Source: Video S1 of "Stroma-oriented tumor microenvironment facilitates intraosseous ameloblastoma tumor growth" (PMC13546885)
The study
The authors collect the secretome (concentrated conditioned medium, enriched in extracellular vesicles) of mesenchymal stromal cells from patients' ameloblastomas (AMMSCs) and test its effects on tumor epithelial cells in culture and in mice.

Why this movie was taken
It is part of the characterisation of the secretome. Living AM-1 cells (human ameloblastoma epithelial line) received secretome from AMMSCs of donor CONV01. Grey is label-free low-coherence holotomography; red is taken to be the secretome's PKH dye (a membrane dye). Single panel, marked XY. The methods give 20 min intervals for up to 48 h, at 20 µg/mL; whether these apply exactly here is unsure. The printed counter reads 1/41 at 00:00:00 in the first frame and 83/88 at 21:30:00 in the last usable one, so the file may join two clips, and the clock may restart and the field or condition may change between them. Scale bar appears to read 10 µm.

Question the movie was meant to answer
Where is the red-labelled material relative to the cells, and does this change with time?

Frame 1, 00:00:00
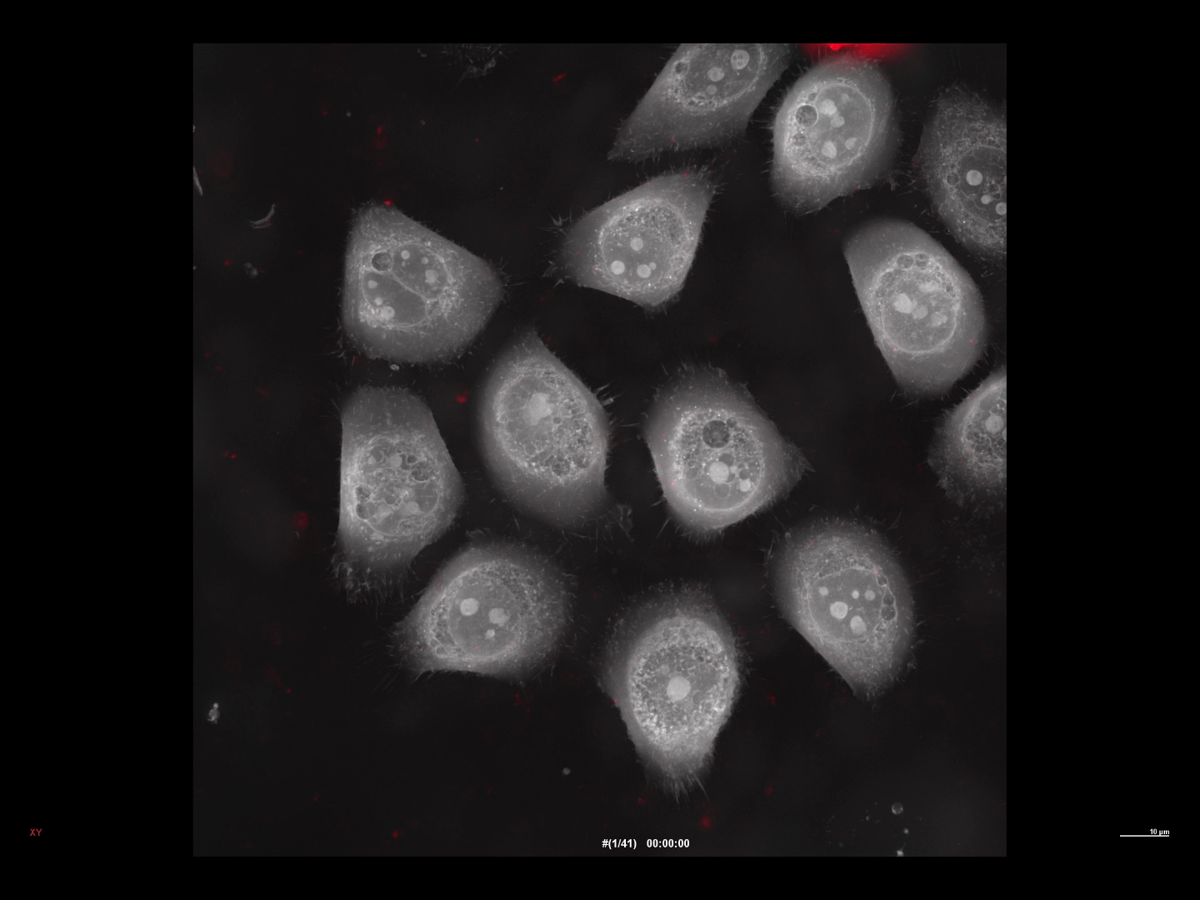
AM-1 cells are ameloblastoma epithelial cells, here sitting apart rather than joined in a sheet, each fringed with fine filopodia or retraction fibres that grip the substrate and reach toward neighbours. Holotomography maps refractive index, so protein-dense nucleoli stand out inside the large nuclei, while the granular cytoplasm around them holds membrane organelles. The round, low-index compartments near many nuclei are probably fluid-filled vacuoles such as enlarged endosomes or macropinosomes, since lipid droplets would have a high index. Intact outlines and well-defined nuclei suggest living interphase cells.

The experiment supplies these cells with the secretome of tumor stromal cells, whose vesicles should carry the PKH dye. In other cells, vesicles settle on the surface, enter by endocytosis or macropinocytosis and move toward perinuclear endosomes and lysosomes; some may fuse with membranes. PKH can also form aggregates or pass to other membranes, so signal alone does not prove vesicle uptake.

At clock zero the labelled material is mostly outside: faint specks lie on the cell-free substrate, with a large bright deposit, probably an aggregate, beside a cell at the field's edge. A few weak puncta overlap cell bodies and margins, but one XY view cannot say whether they are bound or internalised. No cell shows a strong perinuclear cluster yet.

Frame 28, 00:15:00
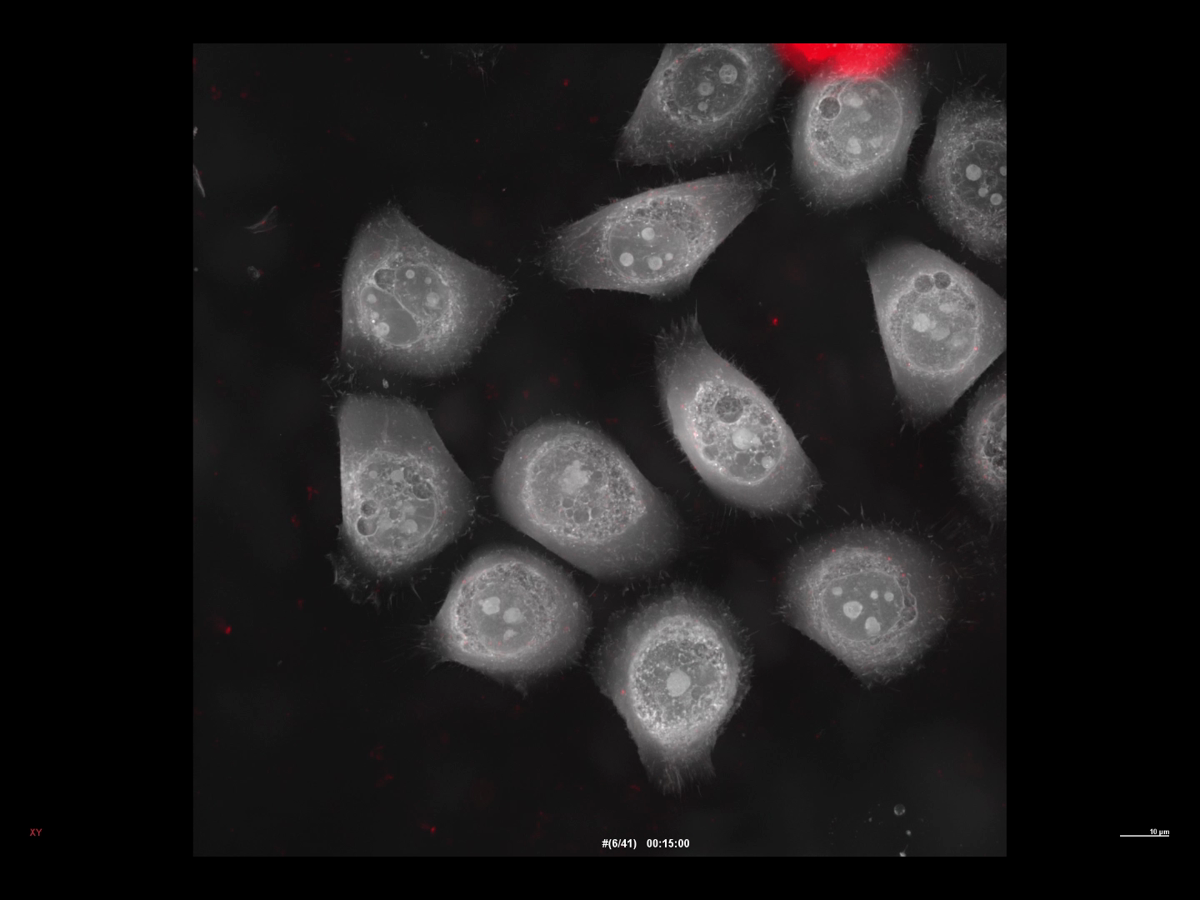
The AM-1 cells are crawling and reshaping within minutes, as actin-driven protrusion and actomyosin retraction probably alternate across each cell. The central cell pushes a fringed tip into the gap above it while its body narrows. Its lower-left neighbour pulls in its pointed upper end and shifts its nucleus roughly 15 µm, nearly 1 µm per minute, and the cell above stretches along its long axis. Large vacuoles travel with their nuclei, so these compartments last at least this long.

The labelled material is starting to gather over the cells. A typical cell carries about three fine puncta in the first minutes and nearly five by 00:09–00:15, while bare substrate gains none. That local rise fits vesicles or dye particles binding to cells and perhaps entering; XY cannot separate the two. Most larger specks still change place from one 3-minute time point to the next, and a cluster that appeared over the upper cell's nuclear edge was gone at the next, so many probably drift in the medium rather than lying on the substrate as I first said. The deposit reaches farther into the field beside its cell, which fits an aggregate shifting or settling better than uptake.

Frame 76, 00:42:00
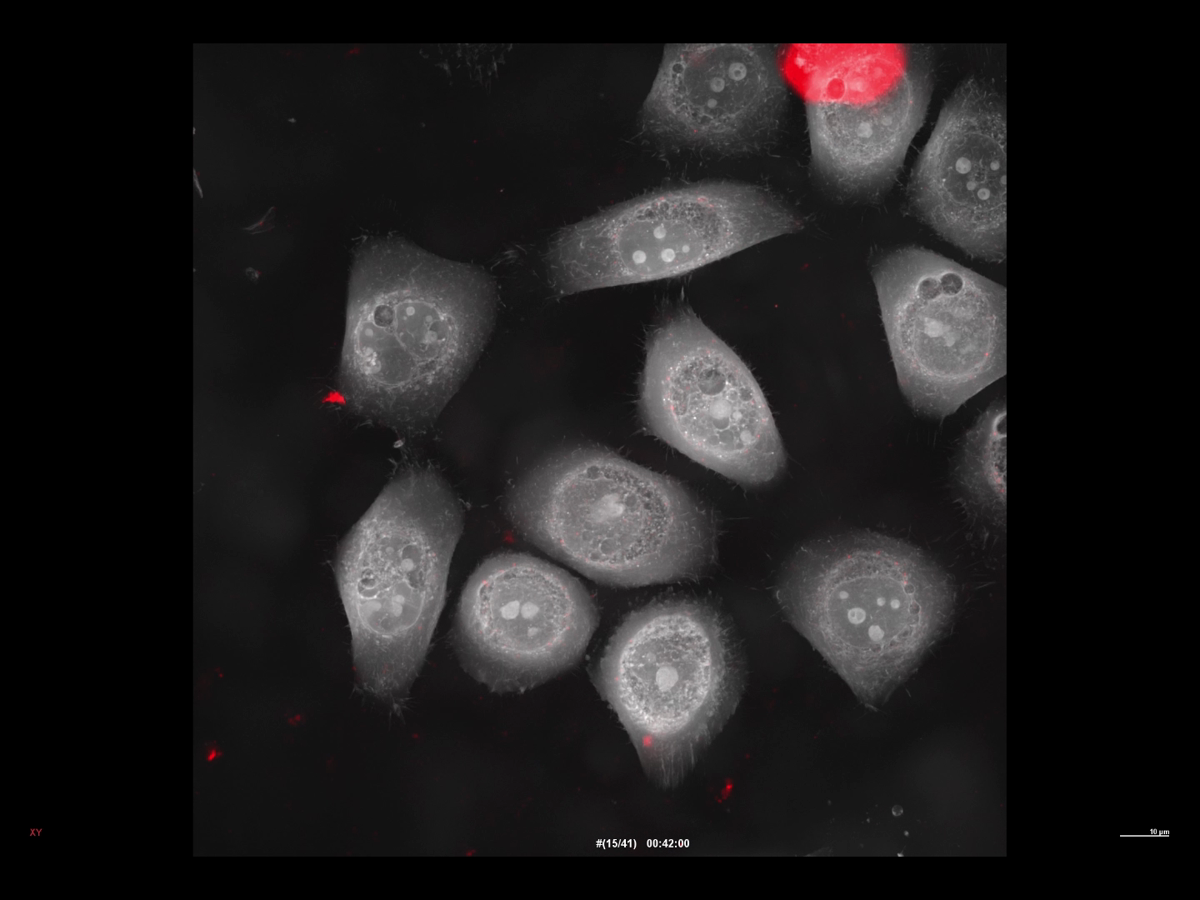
The AM-1 cells keep migrating, now with clearer front-rear polarity. The lower-left cell extends its lower end while its once-broad upper side tapers into a tail, and its nucleus travels about 17 µm in 27 minutes. That pattern fits protrusion at the front with actomyosin contraction at the rear. The central cell moves a few micrometres toward its upper neighbour as its rear retracts, while the oval cell crowds against the two cells below it.

Labelled clumps still mostly come and go in the medium, but one stays within several micrometres of the upper-left cell's lower margin from 33 minutes. It may be tethered to surface fibres, though successive clumps could look similar. Fine puncta keep gathering over the cells, to about nine in a typical cell by 00:30–00:42, many of them around nuclei, while bare substrate shows no such rise. This is early, cell-specific accumulation and a plausible sign of endocytosis, although binding to the surface would add puncta too. The round spot on the bottom cell's tail is too new to interpret. The large deposit now overlaps its adjacent cell and that cell's vacuole; this overlay cannot distinguish material lying above the cell from uptake.

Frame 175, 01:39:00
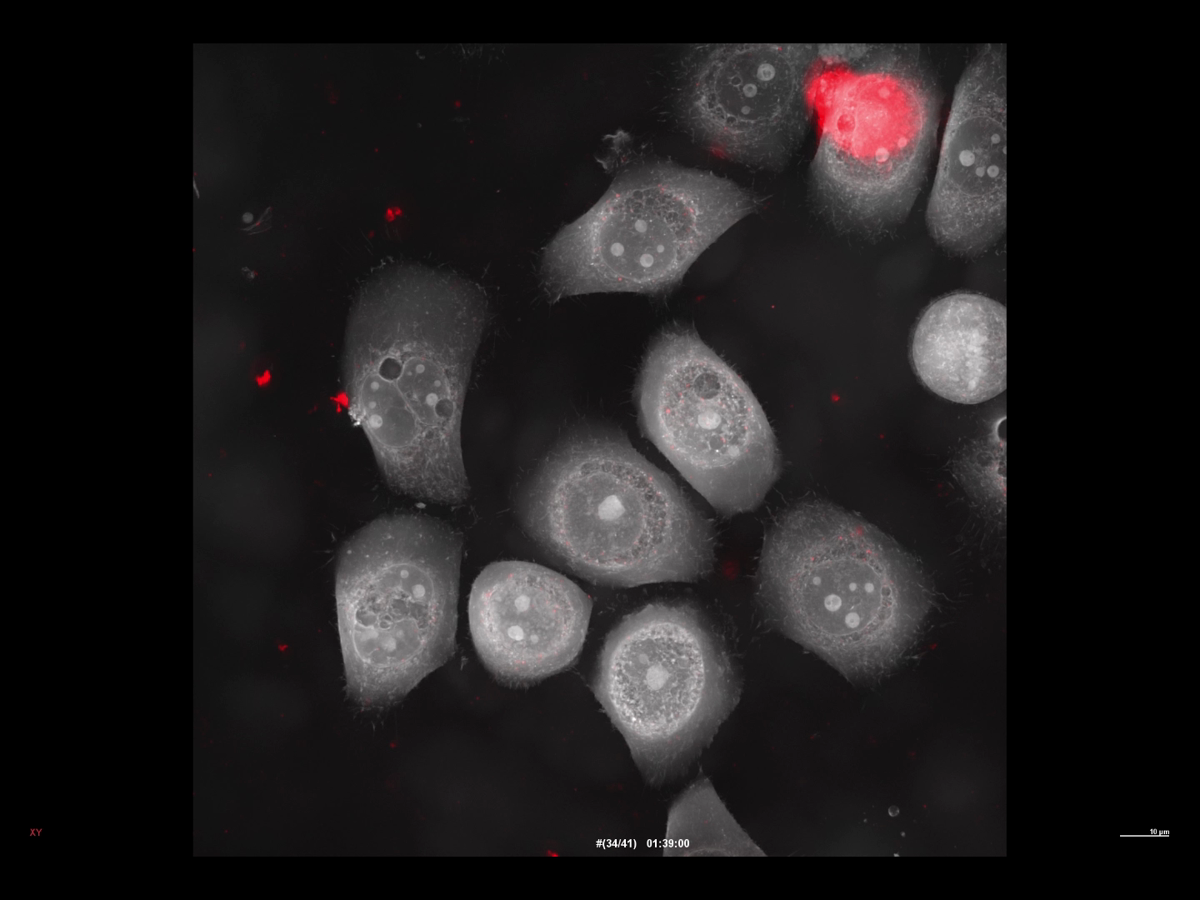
The AM-1 cell at the right edge is dividing: mitotic cells loosen their adhesions and stiffen their cortex. It rounded up between 01:00 and 01:09, and from 01:21 a dense band crosses it, most likely the metaphase plate seen edge-on. No separation is visible yet. One division cannot be attributed to the secretome.

The other cells keep reshaping. The lower-left cell's tapered upper end has broadened again, so the front-rear polarity I described was short-lived.

The clump beside the upper-left cell persists almost in place while that nucleus travels about 11 µm past it, which suits anchorage to substrate or fibres better than internalisation. The spot on the bottom cell's tail was gone by 00:51, so it was transient. The large deposit has shifted with its cell and now covers part of the nuclear region, suggesting adhesion; a membrane dye there probably lies above or below the nucleus. Weak perinuclear puncta continue, perhaps slightly clearer in the central cell, so early uptake remains plausible but unproven.

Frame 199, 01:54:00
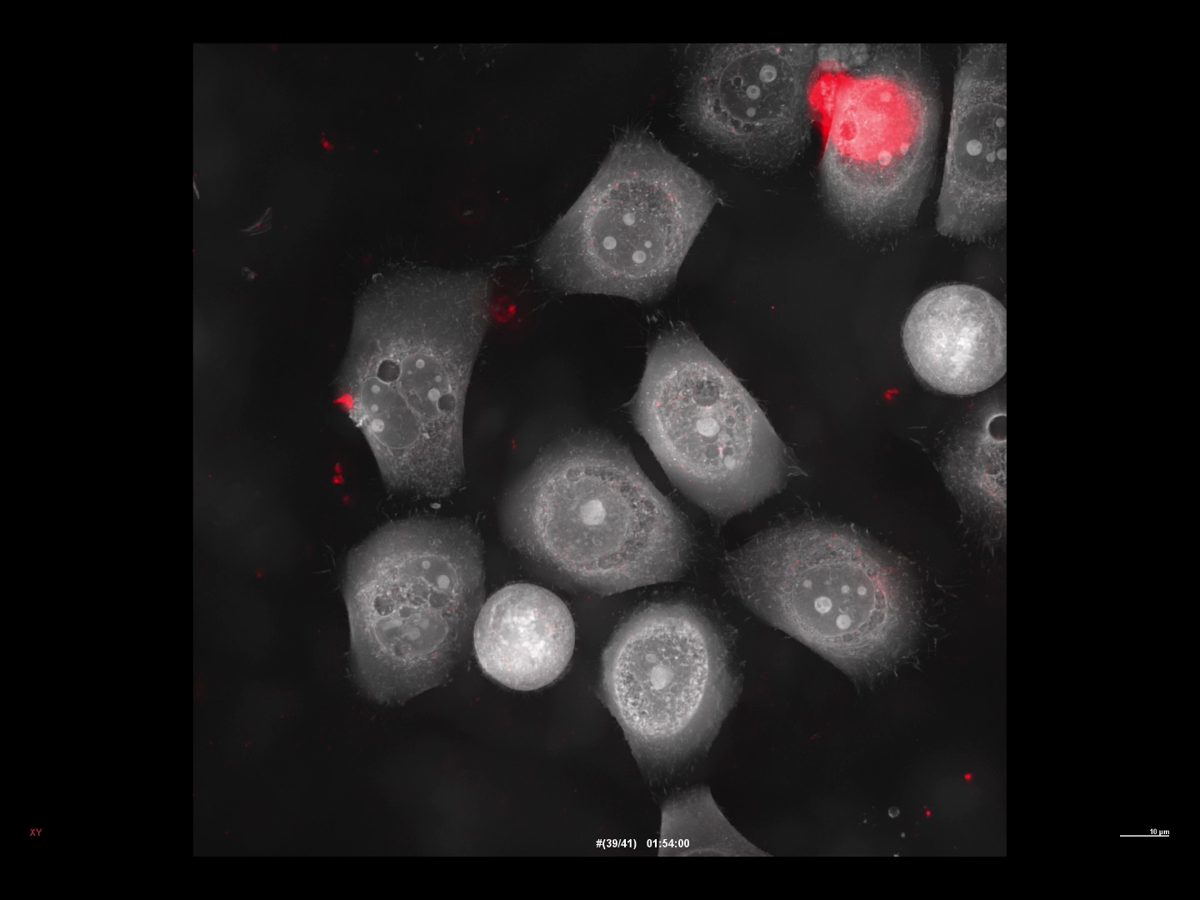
The small oval AM-1 cell is entering mitosis, the second in this field. At 01:42 its nucleoli and nuclear outline are still visible in a rounding body. By 01:45 both are gone, as expected when CDK1 activity dismantles the nucleolus and nuclear envelope. It is now a sphere about 20 µm wide, with dense central material by 01:51, possibly condensed chromosomes. Its earlier compaction, which I read as crowding, may partly have been early mitotic rounding. The right-edge cell remains round and undivided, its plate less distinct, perhaps because the spindle rotated. Two divisions are too few to implicate the secretome.

Beside the oval cell's upper neighbours, the vacuole-bearing cell drew out a lower tail, then withdrew it between 01:48 and 01:51, probably by rear detachment and actomyosin contraction.

The anchored clump and large deposit persist. A faint labelled granule near the vacuole-bearing cell's nucleus, at 01:51 and 01:54, and a haze beside the lower-right cell's nucleus are candidates for uptake, but too brief to establish it.

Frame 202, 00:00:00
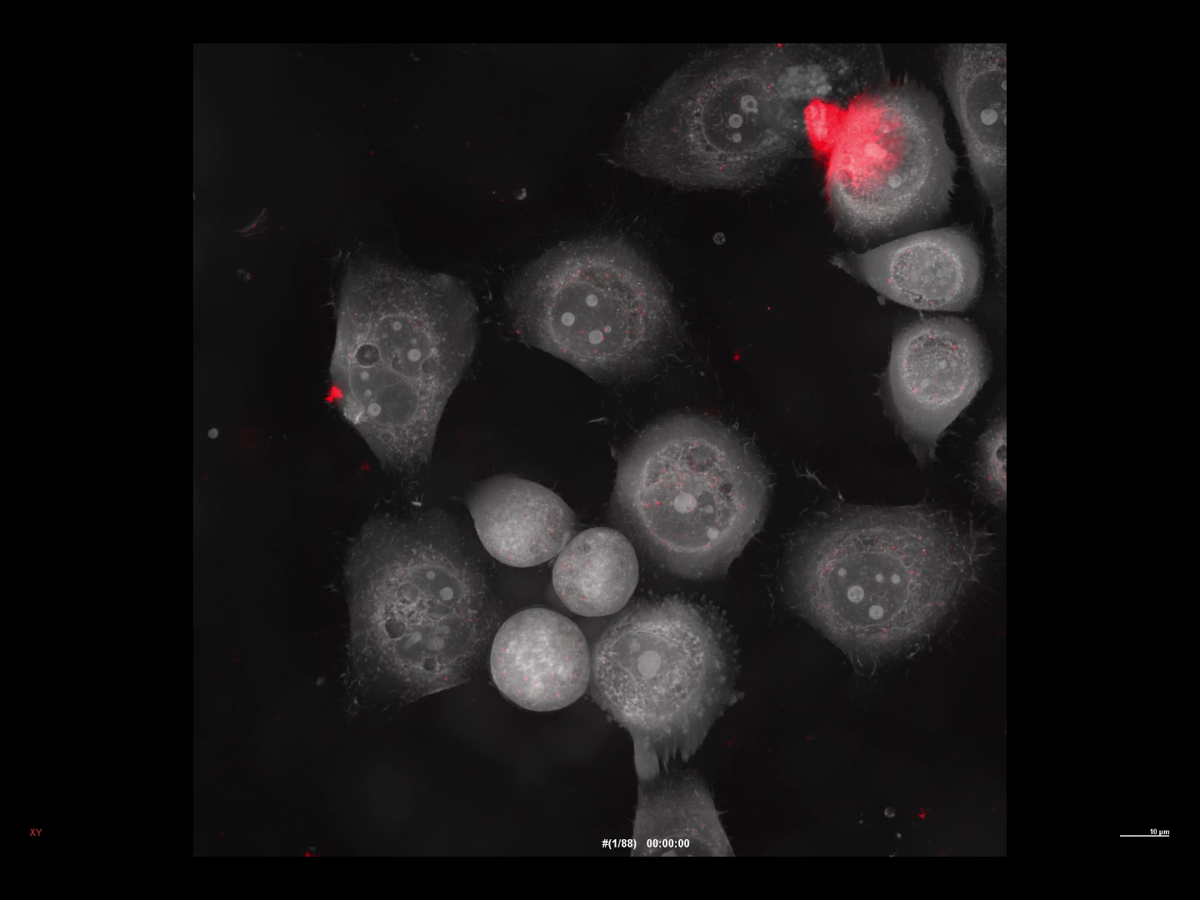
This is the same group of AM-1 cells after the clock restarts: nucleolar patterns match, as do the vacuole, the anchored clump and the large deposit. The cells have advanced by an unknown time. The right-edge cell has evidently completed mitosis while unrecorded: two small cells with re-formed nuclei and several small nucleoli now occupy its place. Their tapered tails show re-adhesion, so I would guess a gap of an hour or more.

Near the former oval mitotic cell, three dense, rounded cells replace two, and the spread central cell is missing. One of these two cells has probably divided, but I cannot tell which. Proliferation remains active, though not attributable to the secretome.

Fine labelled puncta are now somewhat clearer around the nuclei of the vacuole-bearing cell, the four-nucleolus cells and both daughters, as expected from perinuclear endosomes. A display change between clips could contribute. The deposit now covers only one side of its cell, whose nucleus is partly clear, supporting surface adhesion.

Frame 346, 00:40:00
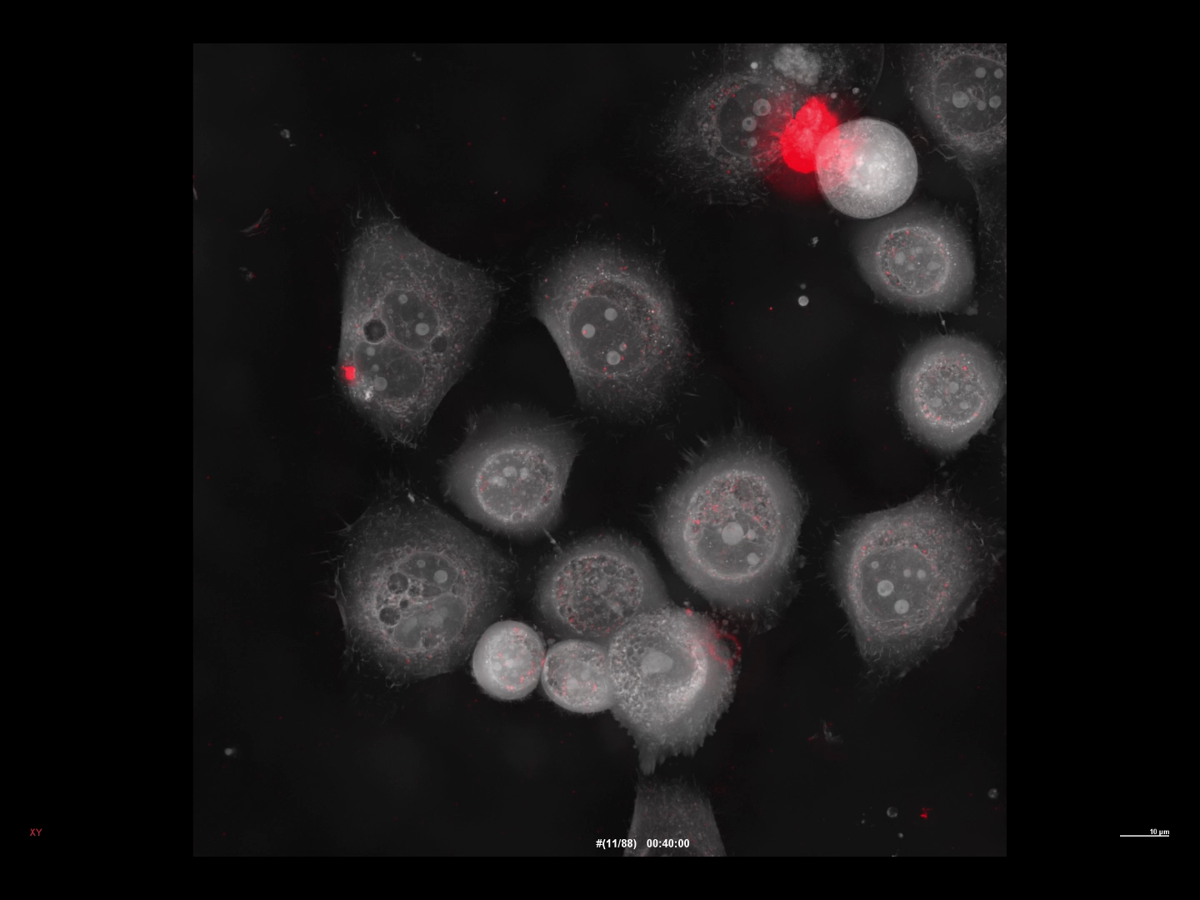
The AM-1 cells are moving through mitosis and its aftermath. The lower round cell was mitotic: by 00:04 its chromosomes form two separated plates while the equator narrows, probably under an actomyosin ring, and by 00:08 it is two daughters. The two dense cells above it are probably sisters from a slightly earlier division. They spread, their nuclear outlines and nucleoli return, and a fine thread with a dense dot, probably the midbody bridge, joins them. A similar bridge links the right-edge daughters, now about 28 µm apart.

The cell beside the large deposit rounds up by 00:04, probably entering mitosis, and is undivided at 00:40. As it draws in, most of the deposit stays behind, strong support for external adhesion. A thin-walled balloon with a clumped, dense nucleus lies against the deposit at the field's edge, best explained as a swollen, dying cell. The smaller clump has travelled about 5 µm with its cell's vacuole and now overlaps its margin, so it probably clings to the cell, not the substrate as I suggested.

Fine perinuclear puncta rise slightly, from about 15 to 20 in a typical cell, and both new daughters carry some, consistent with partitioned endosomes. The labelled loops at the lower cell's margin are too new to interpret.

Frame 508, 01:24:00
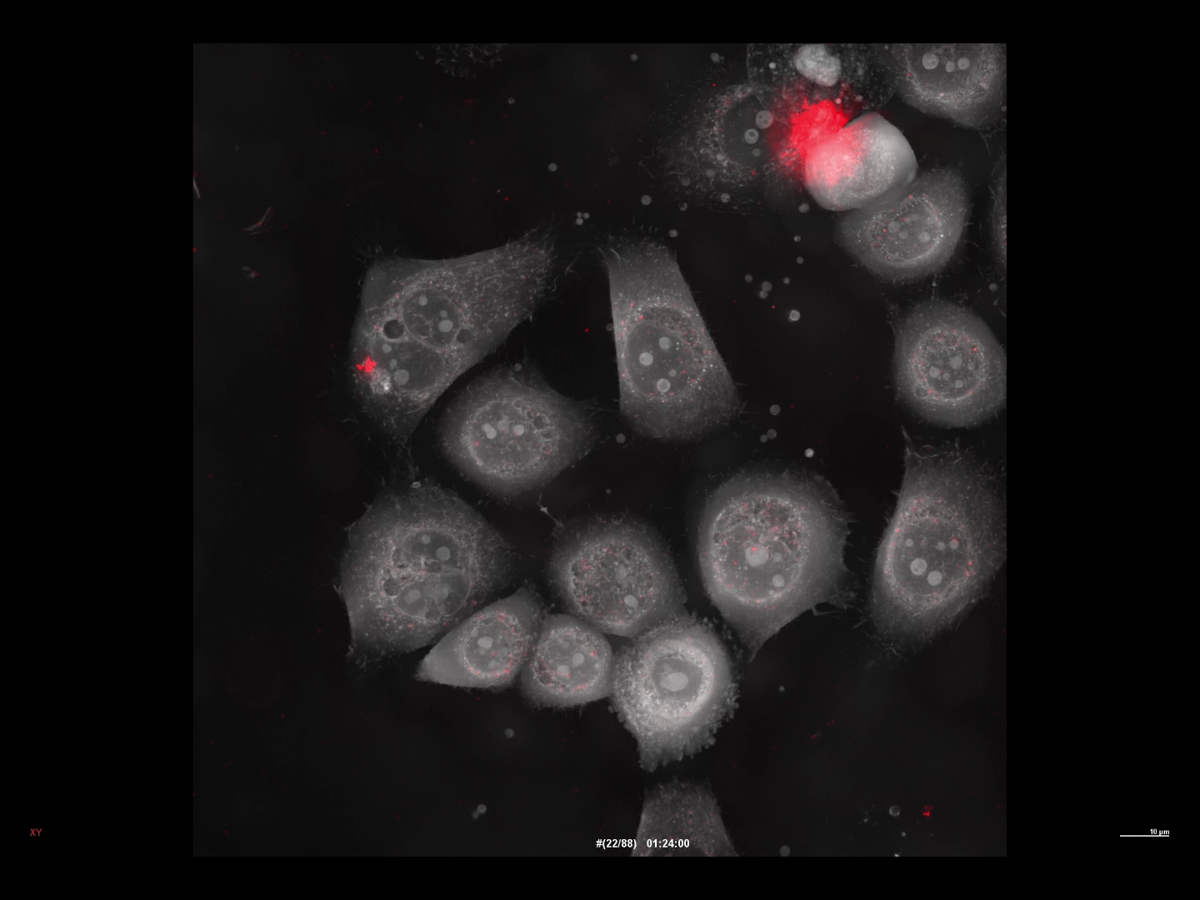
The mitotic AM-1 cell by the large deposit divides. It stays spherical until 01:08, is compact with a dense centre at 01:12, and by 01:20 has two lobes with a cleft between them; at 01:24 two rounded bodies overlap, most likely daughters lying partly one above the other.

The newest sisters below are returning to interphase: their nuclear rims and nucleoli reappear as they flatten, and the outer one draws out a pointed end. The older pair's nuclei separate from about 27 to 37 µm, while a dense dot with fine threads, probably the midbody, remains between them. The lower cell grows more compact with a knobbed, possibly blebbing margin; its nucleolus persists, so mitosis is not established and stress is possible.

The labelled loops there are gone by 00:44, and another bright clump crosses the gap between cells and disappears by 01:16, so both were probably passing aggregates. The small clump again travels with its vacuole-bearing cell, supporting attachment. In the broad cell, puncta stay concentrated in the vesicle-rich pocket beside the nucleus as the cell moves, strengthening the case for endosomes, but without obvious accumulation. The small spheres newly scattered in the medium are mostly unlabelled, possibly shed blebs or debris.

